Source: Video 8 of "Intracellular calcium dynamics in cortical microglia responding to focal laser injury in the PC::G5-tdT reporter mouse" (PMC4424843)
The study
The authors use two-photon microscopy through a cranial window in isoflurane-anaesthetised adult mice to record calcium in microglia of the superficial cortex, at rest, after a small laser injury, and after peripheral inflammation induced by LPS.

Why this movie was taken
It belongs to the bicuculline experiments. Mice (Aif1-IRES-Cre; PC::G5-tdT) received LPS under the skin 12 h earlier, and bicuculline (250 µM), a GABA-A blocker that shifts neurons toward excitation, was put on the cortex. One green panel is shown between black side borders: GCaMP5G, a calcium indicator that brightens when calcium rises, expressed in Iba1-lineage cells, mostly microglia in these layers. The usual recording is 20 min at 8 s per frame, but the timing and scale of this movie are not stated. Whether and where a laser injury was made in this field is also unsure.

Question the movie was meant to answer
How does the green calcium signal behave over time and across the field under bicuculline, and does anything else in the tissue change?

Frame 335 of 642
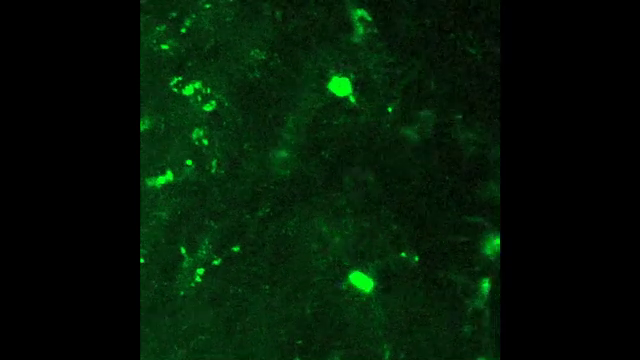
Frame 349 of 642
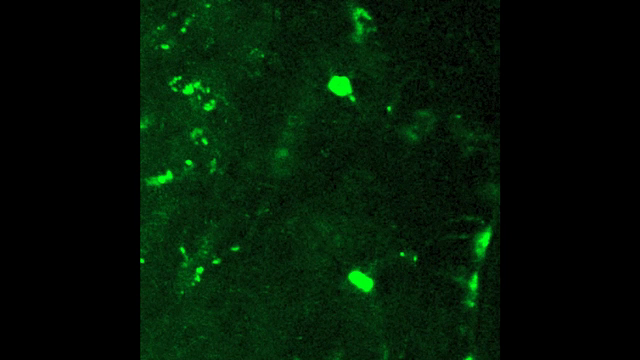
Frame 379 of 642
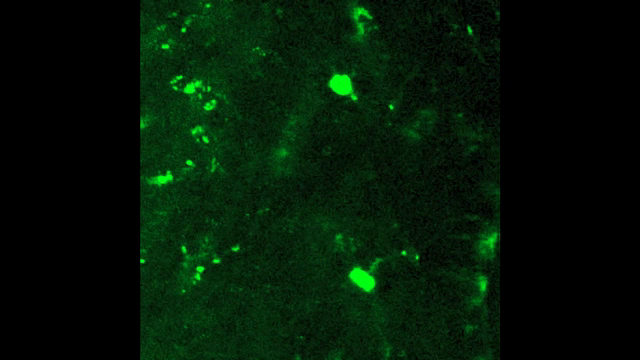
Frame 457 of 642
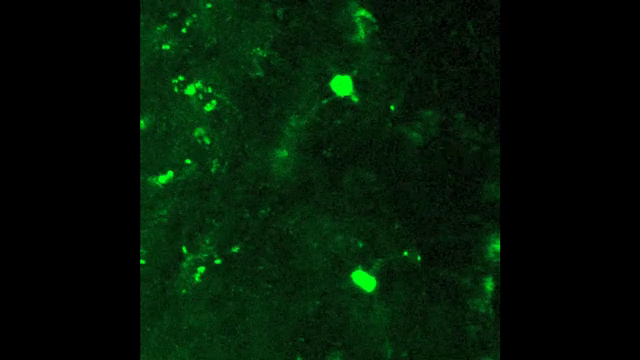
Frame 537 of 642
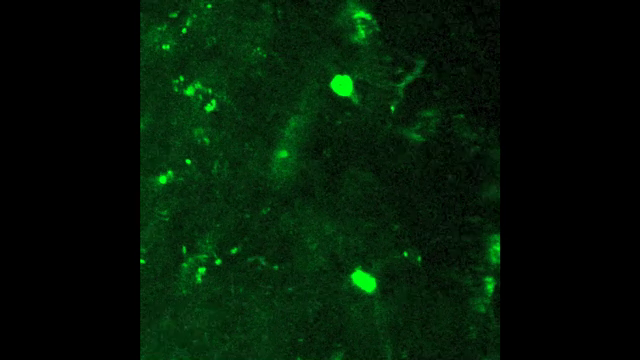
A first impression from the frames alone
Scattered local events look more common after the synchronous episode than before it. Seen: before the wave one clear arbor flash is noted, around 25. In a similar span afterwards the notes and sheets give several: wound-contact processes (379, 457), the small cell near the upper granular puncta (457, 565), the strand by the lower granular group (537) and repeated branching by the upper lesion (489 to 539, 604). Inference: the wave may leave cells sensitized, or lesion signals, drug exposure or isoflurane may build up over time. This is a small count in one field, and slow focal drift could reveal more processes.

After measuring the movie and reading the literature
More immune-cell flashes late; cause not settled
In one recording of wounded mouse brain, local calcium flashes in brain immune cells numbered 4 in the nine minutes before a field-wide calcium wave and 13 in the eight minutes after it, but one recording cannot show that the wave caused the rise, and a late response to the laser wounds explains part of it.

The tests that would settle this could not be run: there is no matched wave-free session, no injury time stamp and no second channel to check focus. What follows concerns one field and 17 flashes.

Two laser scars sit among microglia, the brain's resident immune cells, in an LPS-primed mouse with bicuculline on the cortex. A synchronous wave crosses at 10 min. The first reader thought isolated flashes were commoner afterwards.

Counting brief rises that stand above both the preceding and following period, I find 4 before and 13 after in similar spans. They come from 8 sites: 3 active in both epochs, 5 only after, none only before (site-swap p = 0.008). Crops show the named flashes are real; inverted-signal counts are zero; late flashes pasted into early frames are recovered. Against this, the loosest threshold shows no excess (40 v 31), a simpler detector shows none (48 v 42), removing the first minute after the wave leaves 4 v 8 (p = 0.096), the mean flash time is not significantly late (p = 0.088), and the rate falls in the last minutes. The first reader missed several early flashes. Slow focal drift runs throughout and may have hidden some cells early.

Why the excess? Nine of the 13 late flashes lie within 75 px of a scar. The paper's Figure 3E shows that LPS-primed cells respond late to injury. But counted by eye it gives about 68 transients at minutes 1-9 and 83 at 12-19, only 1.4-fold in rate, while this movie shows 3.8-fold. The two are statistically compatible (p about 0.06), so delayed wound signalling explains part, with bursts in a few cells perhaps the rest. The other movies do not help: Movie 3, with no mid-recording wave, has 8 v 15 by halves, but 8 v 8 once a streak and its large final event are removed; Movie 6 has 4 and 4 after its second wave, with fading signal and no usable baseline before its first. That the recording began just after wounding is inferred.

Wave-driven sensitization therefore remains untested, not refuted. Astrocytes show unsynchronized oscillations minutes after spreading depolarization; meningeal macrophages mostly quieten, with 22% increasing; microglial processes become more active after kainate seizures. The paper has no before/after-wave comparison. Seen: a modest, threshold-dependent late excess in one movie. Best reading, at 45%: delayed injury signalling plus bursting. New biology: possible, about 13%.

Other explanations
(a) Wave or the event driving it (epileptiform activity, ATP) raises local flashing for minutes, ~18%. For: step adjoins the wave; 5 sites appear only after; steeper than Fig 3E. Against: 4 v 8 without the first minute (p = 0.096); declines; single wave, no control. Mechanism untested. 
(b) Slow focal drift brings processes into plane, ~17%. For: monotonic image change, puncta vanish, new structures appear; 5 of 8 sites seen only late. Against: flashes are brief; no lasting plane step across the wave; rate falls while drift continues. No red channel or z-stack to test it. 
(c) Chance bursts in a few cells, ~15%. For: few sites, loose-threshold null. Against: site-swap p = 0.008. 
(d) Cumulative isoflurane/bicuculline, ~5%: drug on 30 min before imaging and anaesthesia throughout surgery; not tested.

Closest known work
Nearest: PMC4424843 (source, opened): same preparation, late timing of injury transients plotted; left as new is only a before/after-wave count (4 v 13) in one movie. 
PMC8037646 (opened, passages): astrocytes show unsynchronized calcium oscillations ~3 min after the spreading-depolarization wave at three times basal rate; same pattern, other cell type and trigger. 
PMC7402678 (opened, passages): microglial process calcium rises after kainate seizures and over days, and within 6-20 min of isoflurane; awake chronic window, no laser wound. 
PMC13171100 (opened, passages): meningeal macrophages after spreading depolarization, 22% persistent increase, 59% persistent decrease. 
PMC5713335 (opened, passages): same group's review, 2017; no information then on microglial calcium in spreading depression. 
PMC6386999 (opened, passages): more cells with transients after damage or LPS.

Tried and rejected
A one-sided running-median detector gave 48 before and 42 after at z>5; it counts moving processes and slow changes, so I replaced it, but it shows no excess. Decoded-frame steps are unusable for timing (repeats and blends). Gain/noise bias rejected. Lasting plane jump rejected. My earlier use of Movie 3 as a late rise without a wave is withdrawn (8 v 8), and so is my earlier statement that Movie 6 argues against sensitization. A check was a syntax error.

